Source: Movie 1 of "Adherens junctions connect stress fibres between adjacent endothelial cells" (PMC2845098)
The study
The authors examine how cell-cell junctions are organised in cultured human umbilical vein endothelial cells (HUVECs), and how junctions relate to the actin cytoskeleton and focal adhesions, using fixed-cell staining, live imaging, electron microscopy, an inflammatory stimulus (TNF-α) and protein knockdown.

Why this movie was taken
It is part of the basic description of junctions in living cells. Two batches of HUVECs were nucleofected separately, one with p120-catenin-GFP (green) and the other with p120-catenin-dsRed (red), then mixed and plated at confluence for 24 h in growth medium; no stimulus or inhibitor is mentioned. p120-catenin is a cytoplasmic component of adherens junctions that binds VE-cadherin. Using two colours lets the contribution of each neighbouring cell be told apart; yellow is where red and green signals overlap in the image. Single panel, fluorescence time-lapse, 1 frame per min; the file has 150 frames. No clock or scale bar is visible in the frames supplied.

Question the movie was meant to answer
How does p120-catenin at the border between two neighbouring endothelial cells behave over time, and what does each cell contribute?

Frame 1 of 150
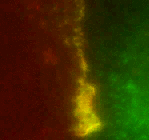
Two HUVECs meet here, and each builds its own half of a shared adherens junction. VE-cadherin from one cell binds VE-cadherin from the other across the gap, and inside each cell p120-catenin holds the cadherin's juxtamembrane tail. In other work, p120 masks an endocytic signal there and keeps cadherin at the surface, while β- and α-catenin link the complex to actin. Because p120 is cytoplasmic, each tag stays with the cell that made it, so the movie can test whether the neighbours assemble, move and lose junctional p120 together.

At the start the contact is already established, and both cells contribute to it: p120-GFP and p120-dsRed coincide along the border, as expected for paired complexes too close together for light microscopy to separate. The junction is not uniform. Part of it is a thin, beaded line of small clusters, and it widens into a broad, strongly labelled patch with uneven texture. Such a patch probably forms where the cell margins overlap and adhere over an area, although a tilted or folded contact could look similar. Diffuse p120 in each cell body, stronger in the GFP cell, is probably mostly the non-junctional pool. One frame cannot show whether either form is stable.

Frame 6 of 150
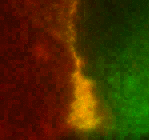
Both cells keep their p120 together while the junction changes shape, as expected if cadherins paired across the border couple the two halves. Over these five minutes the thin stretch of border shifts toward the dsRed cell, and p120-GFP and p120-dsRed move with it without visibly separating. A diffuse p120-dsRed spot inside that cell shifts the same way while the GFP cell's interior stays nearly in place. This argues against simple stage drift and suggests local movement of the dsRed cell's margin, probably driven by actomyosin pull or by the neighbour pushing in.

The broad patch persists but remodels: its waist fills out into a wedge, and the bright bar along its far edge fades into the surrounding p120. That bar was probably a dense cluster or fold that dispersed or flattened. From frame 4 the contact also turns richer in p120-dsRed. Its dsRed-to-GFP ratio rises by about a third, the cell bodies' by only about a tenth, and p120-GFP falls in the patch although the GFP cell body does not dim. A change in overall scaling therefore explains only part of it. The GFP cell may have briefly lost some p120 from its half, but a difference in focus between the two signals could look the same.

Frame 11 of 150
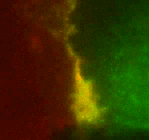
The junction keeps remodelling as a coupled unit, but different stretches now move in opposite directions. The broad patch withdraws its lower corner from the dsRed cell and, from about frame 8, extends a short spur into the GFP cell's territory that persists to frame 11. Meanwhile the thin border above bends further toward the dsRed cell, and the neck between them becomes a straighter, longer line. Stage drift cannot produce opposed movements, so local forces are probably at work: actomyosin tension could straighten the neck, while protrusion or retraction of overlapping margins reshapes the patch.

Higher up, hazy p120 resolves into a small knot with a faint side branch, perhaps a fold or the edge of a thin overlap. Both tags still follow every larger rearrangement. The contact's two tags return to their starting balance by frame 9, as p120-GFP recovers in the patch and before the cell bodies' own balance changes much. The dsRed-rich phase was therefore brief and mostly confined to the contact. The smaller dsRed loss at frame 11 also appears in the cell body, so that part looks like signal scaling. Within this frame the neck is still richer in dsRed than the patch below, so the two contributions, or the cytoplasmic background, may differ locally.

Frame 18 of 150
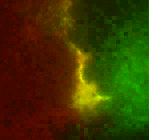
The two cells shrink the broad adhesion area and turn more of their border into linear junction, so patch and line look like interchangeable states of one contact. The patch becomes shorter while the neck above it lengthens, thins and gains a sharp bend. The neck, the spur, the knot and the dsRed cell's p120 spot all move the same way along the border, while p120 structures inside the GFP cell stay nearly in place. The dsRed cell therefore seems to slide past its neighbour and carry the contact with it, which stage drift cannot explain. The contact's lower end recedes by nearly a tenth of the field in these seven minutes, and a small weakly labelled area widens beyond it; both margins may be parting there, or an unlabelled neighbour moving in.

The spur into the GFP cell first broadens into a lobe by frame 15, then sharpens into a narrow spike by frame 18. It probably marks a fold or finger of overlapping membrane being narrowed by retraction or actomyosin tension. p120-GFP dominates toward its tip, perhaps partly from that cell's cytoplasm, so equal contributions cannot be assumed there. Elsewhere the tags remain together. The upper border blurs as the neck sharpens, which may reflect focus rather than lost p120.

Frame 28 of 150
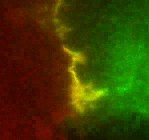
The two cells open up their broad adhesion into a coarse network, so an area contact can apparently break into strands as well as shrink to a line. The patch stays fairly solid until about frame 23; then gaps appear and it divides into a more dsRed-rich band along the border and a GFP-rich lobe pointing into the GFP cell. Local loss of cadherin clusters or parting of overlapped membranes could make such gaps.

The spike keeps lengthening until frame 23, so the narrowing I described was not simple retraction. Its outer part then breaks into spots with little detectable dsRed, while the base shortens and thickens. These spots may be unpaired p120 on a membrane fold or in the GFP cell's cytoplasm; p120 alone cannot show that cadherin was internalised.

The neck, straight at frame 20, kinks toward the dsRed cell, perhaps as tension eases or local pulls differ. Beside it, the upper knot becomes a hooked lobe carrying both tags, so paired remodelling continues there.

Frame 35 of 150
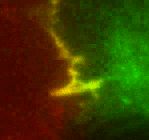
The two cells condense their broad adhesion into a narrow bar lying across the border, so the open network was a passing stage rather than lasting disassembly. At frames 29-30 the gap sharpens into a hole between a dsRed-rich patch and the GFP-rich spike, then closes as the contact compacts. From about frame 31 the patch loses its lower tail and extends quickly into the dsRed cell, tapering to a point by frame 35. Opposed actomyosin pulls could stretch paired clusters into such a bar; collapse of overlapping membranes onto a fold could also do it. Actin is not labelled, so the movie cannot decide.

Both tags run along most of the bar, but each end is richer in p120 from the cell it points into, partly perhaps because of cytoplasmic background. Meanwhile, the neck shortens and zigzags, suggesting compression or slackening, while the patchy border above becomes a more continuous diagonal line. Linear and area contact are thus remodelled at the same time within one junction.

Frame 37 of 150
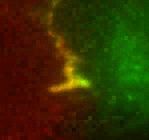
The two cells now shorten their bar from one side only, so its ends seem to be controlled separately. The end reaching into the GFP cell loses its side branch and a faint strand toward that cell's interior by frame 36, then retracts and tilts within the next minute, leaving a compact GFP-rich tip. The end in the dsRed cell thins but holds its reach. Loss of an anchor or pull on the GFP side could let the bar recoil; collapse of a membrane fold would look similar. GFP also dims in the cell body, so the fading alone does not show p120 leaving the junction.

The neck thickens and its zigzag smooths as the hooked lobe above fades into it, probably by merging overlapped margins. On the diagonal border, dsRed and GFP briefly lie side by side, with dsRed toward the GFP cell. The margins may interdigitate there, but movement between channel exposures could also separate them, so this is not evidence of uncoupling.

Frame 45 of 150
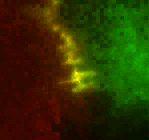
The two cells trade their single transverse bar for several short fingers pointing into the GFP cell, so the junction reorganises its side branches without giving up the contact. The GFP-side tip first rounds into a compact knot carrying both tags at frames 40-42, then splays into two prongs that lengthen by frame 45. The arm in the dsRed cell thins but keeps its reach until about frame 42, then roughly halves by frame 44 and remains as a thread. This staggered timing supports separate control of the two ends.

In other endothelial work, junctions set across the border are often pulled by attached actin bundles; several such pulls could split the knot, though interdigitating membrane folds would look similar. The lower prong has a dsRed-rich fringe far out, so the earlier pattern of each end being richest in the host cell's p120 does not always hold. The neck meanwhile becomes serrated, with a weakly labelled gap just above the knot. The overall shift toward GFP also occurs in the cell bodies, so it does not show exchange at the junction.

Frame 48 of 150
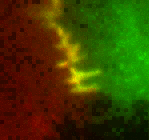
The two cells keep exchanging one set of side branches for another, now on both faces of the border. As the old thread into the dsRed cell shortens to a stub by frame 48, a new finger grows into that cell from the base of the neck. It is clear at frame 47 and by frame 48 is a compact bar weakly joined to the border. The small GFP-side spur at the same level had already faded at frame 46, so pull or membrane folding there may have switched sides. Both tags enter the new finger, as expected for paired cadherin complexes.

The prongs into the GFP cell persist: the upper lengthens and sharpens, while the lower straightens. Lasting minutes and becoming straighter suits tension along actin bundles, though actin is unseen. The lower prong keeps its dsRed-rich outer edge, whereas the upper is mostly GFP-rich. A uniform channel offset would not readily explain that difference; local overlap or unequal p120 could. The rise in dsRed extends throughout its cell, so it is not junctional recruitment.

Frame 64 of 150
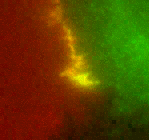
The two cells gather their separate fingers back into one broad adhesion, so fingers and area contact also appear to be interchangeable. The finger into the dsRed cell is gone by frame 51 as the GFP-side prongs shorten and thicken. The prongs then fuse from their bases, leaving a compact patch by frame 56, with only a faint GFP-rich strand beyond it. Loss of pull at the finger tips could let paired clusters coalesce; spreading of overlapped membranes is an alternative.

The neck zigzags around frame 53, with a notch separating its spur from the patch. By frame 61 the notch has filled, and by frame 64 the neck's upper part is thinner and straighter, perhaps under renewed tension, while the patch tapers into the GFP cell and a short dsRed-rich point reaches the other way.

Both tags persist throughout. dsRed rises across the whole field, so it is not recruitment, yet the patch stays more GFP-rich than the neck, through unequal p120 or underlying cytoplasm.

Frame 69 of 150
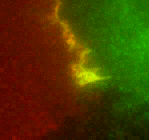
The two cells shift this part of their junction toward the GFP cell, withdrawing the branch on one face as they sharpen the one on the other. The dsRed-side point holds its reach until about frame 66, shortens and is gone by frame 69; the GFP-side tip stays blunt through frame 68, then draws into a thin spike within a minute. The border above and the dsRed cell's lower edge move little, so stage drift is unlikely. Net pull from the GFP cell, or a push from its neighbour, could explain this.

Between patch and neck, the broad adhesion narrows to a line, with a new GFP-side spur from about frame 67. The neck clumps and steps sideways, so its straightness at frame 64 was brief. Overlapped margins are probably parting or folding there.

Both tags persist through the patch. Its shift toward GFP partly follows field-wide dsRed dimming, so it does not show p120 loss. The hazy upper border sharpens by frame 69, perhaps through focus.

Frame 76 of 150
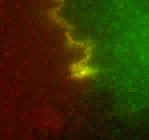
The two cells lengthen and fold the border above their broad adhesion while that adhesion becomes more compact, so linear junction is not necessarily pulled straight as it forms. The clumped neck thins and bows into the GFP cell, forming a clear loop by frames 74-76, with dsRed-cell cytoplasm apparently filling its concave side. A small dsRed-cell protrusion, or local pull from the GFP cell, could bend it this way. Farther up, the border bends more sharply toward the dsRed cell, so a uniform shift cannot explain the folding.

At frames 70-71 the link between neck and patch is weak; by frame 74 a continuous thin line carrying both tags joins them, suggesting that paired clusters regrouped there. The patch meanwhile reverses its earlier shift: a tail toward the dsRed cell sharpens at frames 73-74, then rounds up, while the GFP-rich spike is long until frame 74 and shortens to a faint stub by frame 76. Relaxed opposing pulls or refolded membranes could do this. Both cell bodies dim at the end, which accounts for part of the spike's fading, so lower intensity does not show p120 loss.

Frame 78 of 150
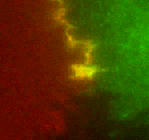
The two cells keep their patch and linear border joined but move the joint between them. At frame 76 the lower arm of the loop curved back to the middle of the patch; by frame 77 it drops nearly straight into the GFP-cell half, and it stays there at frame 78. Both tags make this move together, so paired complexes probably slid or regrouped along the contact, perhaps as tension straightened the arm. The patch becomes blunter and more evenly filled toward the GFP cell, as if overlapped margins were spreading there.

The GFP-rich spike lengthens again at frame 77, then shortens to a beaded stub, so this side branch extends and withdraws within a minute or two. Farther up, the bend into the dsRed cell relaxes, and a small side branch curls off the border toward the GFP cell, probably a fold or a local parting of overlap. Both cell bodies brighten too, so the brighter patch is not evidence of p120 recruitment.

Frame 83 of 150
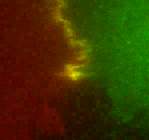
The two cells break up the evenly filled adhesion again and draw what remains toward the dsRed cell. The patch narrows on its GFP side by frame 79, then a notch opens there and by frame 82 leaves two arms: an upper one carrying both tags and a lower, GFP-rich spike. The spike lengthens through frames 81-82 and shortens to a compact knot within the next minute, while a faint dsRed-rich strand reaches the other way from about frame 81. The border above moves little, so local recoil or a stronger pull from the dsRed side is likelier than drift; separation of overlapped margins could open the notch.

The straight arm I linked to tension lasted only briefly: it gathers a bright cluster, then buckles into short transverse folds. Its joint with the patch is weak by frame 82, when the patch's upper arm extends beneath it, possibly the start of a new link. The side branch higher up has merged into the border. Both tags persist despite general dimming, so the contact is refolded, with no sign that one cell has lost its half.

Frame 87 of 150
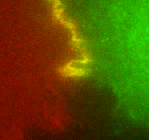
The two cells re-establish the weak joint between their linear border and their broad adhesion, which supports my suggestion that the patch's upper arm was starting a new link. The arm reaches the border at its GFP-side corner by frame 85, and by frame 87 a bright cluster carrying both tags marks that corner. Above it, the transverse folds crowd together and by frame 86 have largely merged into a slanting line, probably as folded or overlapping margins came together.

The contact now makes a sharp Z: dsRed-cell territory fills the notch above the arm, and a narrow GFP-tinged gap separates the arm from the patch below, as if the two margins interlock. The patch widens both ways, mostly toward the GFP cell by frame 85 and later as a dsRed-rich wedge toward the other cell. Spreading overlap or opposed pulls could do this. Both cell bodies also brighten, so brightness alone does not show p120 recruitment.

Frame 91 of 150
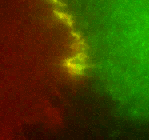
The two cells close the gap inside the Z and pack its arm and patch into a compact wedge, so the interlocked margins I described last only a few minutes. From frame 88 the wedge's dsRed-side point draws back, and by frames 89-90 p120 extends down from the GFP-side corner, almost enclosing a GFP-tinged pocket. By frame 91 the pocket is smaller and less distinct, beside a GFP-rich core. A small GFP-cell fold may have been pinched between sheets of contact, or overlapping margins may have come together; either could leave both tags closely packed.

A faint GFP-rich spike reaches into the GFP cell by frame 89 and thins to a trace by frame 91, another brief side branch.

Above, the merged border separates into oblique, stepped segments with weakly labelled links, and a hazy dsRed-rich area lies behind a beaded line just above the wedge, probably a shallow overlap. Both tags stay in the bright segments, and dsRed dims throughout its cell, so its weakening does not show junctional loss.

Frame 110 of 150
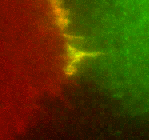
The two cells cycle their broad adhesion through a compact line and a solid patch, then draw it out into a branched contact with long spikes in the GFP cell. The wedge opens into layered folds by frame 94, narrows by frame 97 and refills as a patch at frame 101. It divides by frame 104, and by frames 107-110 one arm has become a long, thin spike carrying both tags, while the dsRed-side knob becomes a small hook. A parallel, fainter spike forms above it. Since each tag stays in its own cell, p120-dsRed along the spike indicates that the dsRed cell's membrane also reaches in, making it a two-sided finger. Pull from aligned actin bundles in the GFP cell could draw out such straight, parallel fingers; protrusion by the dsRed cell could look the same.

Higher up, a finger with a GFP-rich tip lengthens by frame 97 and is gone by frame 101, so spikes turn over individually. The border there later thickens and looks richer in dsRed, but that signal also rises throughout its cell. That cell's lower margin, away from the junction, withdraws by more than a tenth of the field's width by frame 110, and the weakly labelled area between the two cells grows by about a third, while the contact's own end holds its place. Wider movement of the dsRed cell may thus contribute.

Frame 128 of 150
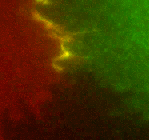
The two cells first multiply the parallel spikes, then take most of them down and narrow the contact back to a thin line, so even straight, parallel spikes last only minutes. By frame 116 the junction is a comb of prongs reaching into the GFP cell, with the main one thickened and GFP-rich. It thins by frame 119, and by frame 122 a compact knot carrying both tags remains, with a detached GFP-rich spot beyond it. A short dsRed-rich finger on the opposite face also fades to a fragment by frame 125. Such remnants could be unpaired p120 on collapsing membrane, or cytoplasmic background.

Above the knot, a hazy area carrying both tags, probably overlapped margins, spreads by frame 122 and condenses into a narrow link by frame 128; a thin spike into the GFP cell leaves its edge at frame 124 and is still there at frame 128. The knot stretches along the border, then shrinks to a bright node with a hook and a faint spike. Farther up, the border swings steadily into the dsRed cell and folds sharply, while the node moves far less. Local advance of the GFP cell or pull from its neighbour would fit better than drift.

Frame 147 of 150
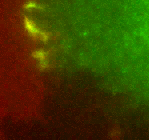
The two cells rebuild the comb and then collapse it as their border advances into the dsRed cell, so spikes and line can form repeatedly at one contact. By frame 131 the node and its hook have opened into roughly parallel prongs reaching into the GFP cell. By frame 134 the middle one is dsRed-rich at its base and GFP-rich toward its tip, probably partly from the cytoplasm around it. The prongs shorten unevenly, and by frame 141 most p120 lies in a continuous line. At frame 144 a middle thread still stands out, with fainter ones beside it and p120-dsRed along them, and by frame 147 none is distinct. Brief pulls along actin bundles, then release, would fit; so would membrane fingers folding back.

The lower contact now catches up with the border above, while the dsRed cell's lower margin moves less, arguing against drift.

By frame 147 the line is broken into short, thick segments separated by a weakly labelled gap. Clusters may have coalesced or adhesion loosened, but p120 cannot show whether the membranes parted. Both tags remain in the segments; their greener balance follows GFP brightening and dsRed dimming in the cell bodies.

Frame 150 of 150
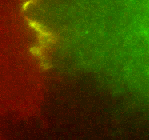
The two cells bridge the gap between their lower two junction segments, so the break at frame 147 was brief, and lasting separation there is unlikely. The upper segment straightens and extends toward the GFP cell, a faint link appears by frame 149, and by frame 150 a hazy patch carrying both tags joins the segments around a notch of dsRed-cell territory. Margins probably overlapped again and clusters regrouped, although tilting of the contact into focus could also help. The lower bar becomes a knob with a fainter tail, while the gap above the upper segment stays weakly labelled, crossed partly by a dsRed-rich thread. The jump in dsRed at frame 149 is cell-wide, so it is not recruitment.

Over the whole movie, both neighbours keep p120 in the main contact as it cycles between lines, patches and spikes within minutes. Their halves mostly rearrange together, with local imbalances, but the movie does not show whether individual molecules exchange or what force drives this.

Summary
Two neighbouring HUVECs keep a shared adherens junction that is rebuilt every few minutes. In other work, VE-cadherin pairs across the border, p120 masks its endocytic signals (PMC4760304), and other catenins link it to actin. Here both cells' p120 starts in a thin beaded line joined to a broad patch (0 min). The patch opens into a network (27 min), condenses into a bar across the border (34 min), splits into fingers (44-47 min) and regathers (63 min). It later forms a spike (68 min), a Z-shaped fold (86 min) and combs of prongs in the GFP cell (about 106-115 and 130-133 min), which mostly collapse toward a line each time. A break at 146 min is bridged by 149 min.

The whole contact also moves. In the first 15 minutes the dsRed cell's interior shifts with the border while the GFP cell's interior barely moves. The contact's lower end recedes by nearly a third of the field's height in about 36 minutes and by half by 120 minutes, and a weakly labelled area opens beyond it, reaching about a fifth of the field. The upper border ends about a third of the field's width farther into the dsRed side.

In other HUVEC work, overlapping lamellipodia lay down VE-cadherin plaques that gather as they retract (PMC7815704), and radial actin bundles put tension on punctate junctions (PMC4661603). Either could drive the cycles seen here; neither lamellipodia nor actin is labelled.

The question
The movie answers this partly. It clearly shows that p120 at the border is dynamic and that both cells contribute: both tags occupy the main contact as it changes from patch (frame 1) to bar (35), spike (69), Z-fold (87) and short segments (150). Fingers are mostly two-sided: p120-dsRed runs along the spikes in the GFP cell (frames 48, 110, 144), and p120-GFP along the arm in the dsRed cell (35-43). The two halves mostly move together, as paired cadherin complexes would. The match is imperfect: the bar's ends are richer in the host cell's p120 (frame 35), outer spots show little dsRed (28), and from 3 to 7 min the contact turns dsRed-rich more than the cell bodies do. Otherwise minute-to-minute brightness at the contact largely follows that in the cell bodies, so it cannot report recruitment. The movie cannot show molecular exchange, cadherin internalisation or force, and one border cannot establish how general this is.

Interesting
1. The most active contact lies at the receding end of the doubly labelled border, beside the opening weakly labelled area (frames 69, 87, 150). This could be an unlabelled third cell moving in or a real gap; I am unsure which. VE-cadherin and membrane staining would distinguish them, and tracking many borders would test whether corners remodel more.

2. Long, parallel spikes favour the GFP cell, especially late, yet carry p120 from both cells, so the dsRed cell's membrane reaches in too. Unbalanced pulling moves endothelial junctions toward the cell that pulls away (PMC4947187), but protrusion could look the same; confidence is moderate for the bias, low for the cause. Image actin with both p120 tags, swap the tags, and cut bundles by laser or inhibit myosin.

3. Some spike tips and leftover spots are GFP-rich with little dsRed (27 and 121 min). They could be unpaired complexes, internalised membrane or cytoplasmic background; confidence is low. Tagged VE-cadherin in each cell, surface-antibody uptake and faster super-resolution imaging could separate these.

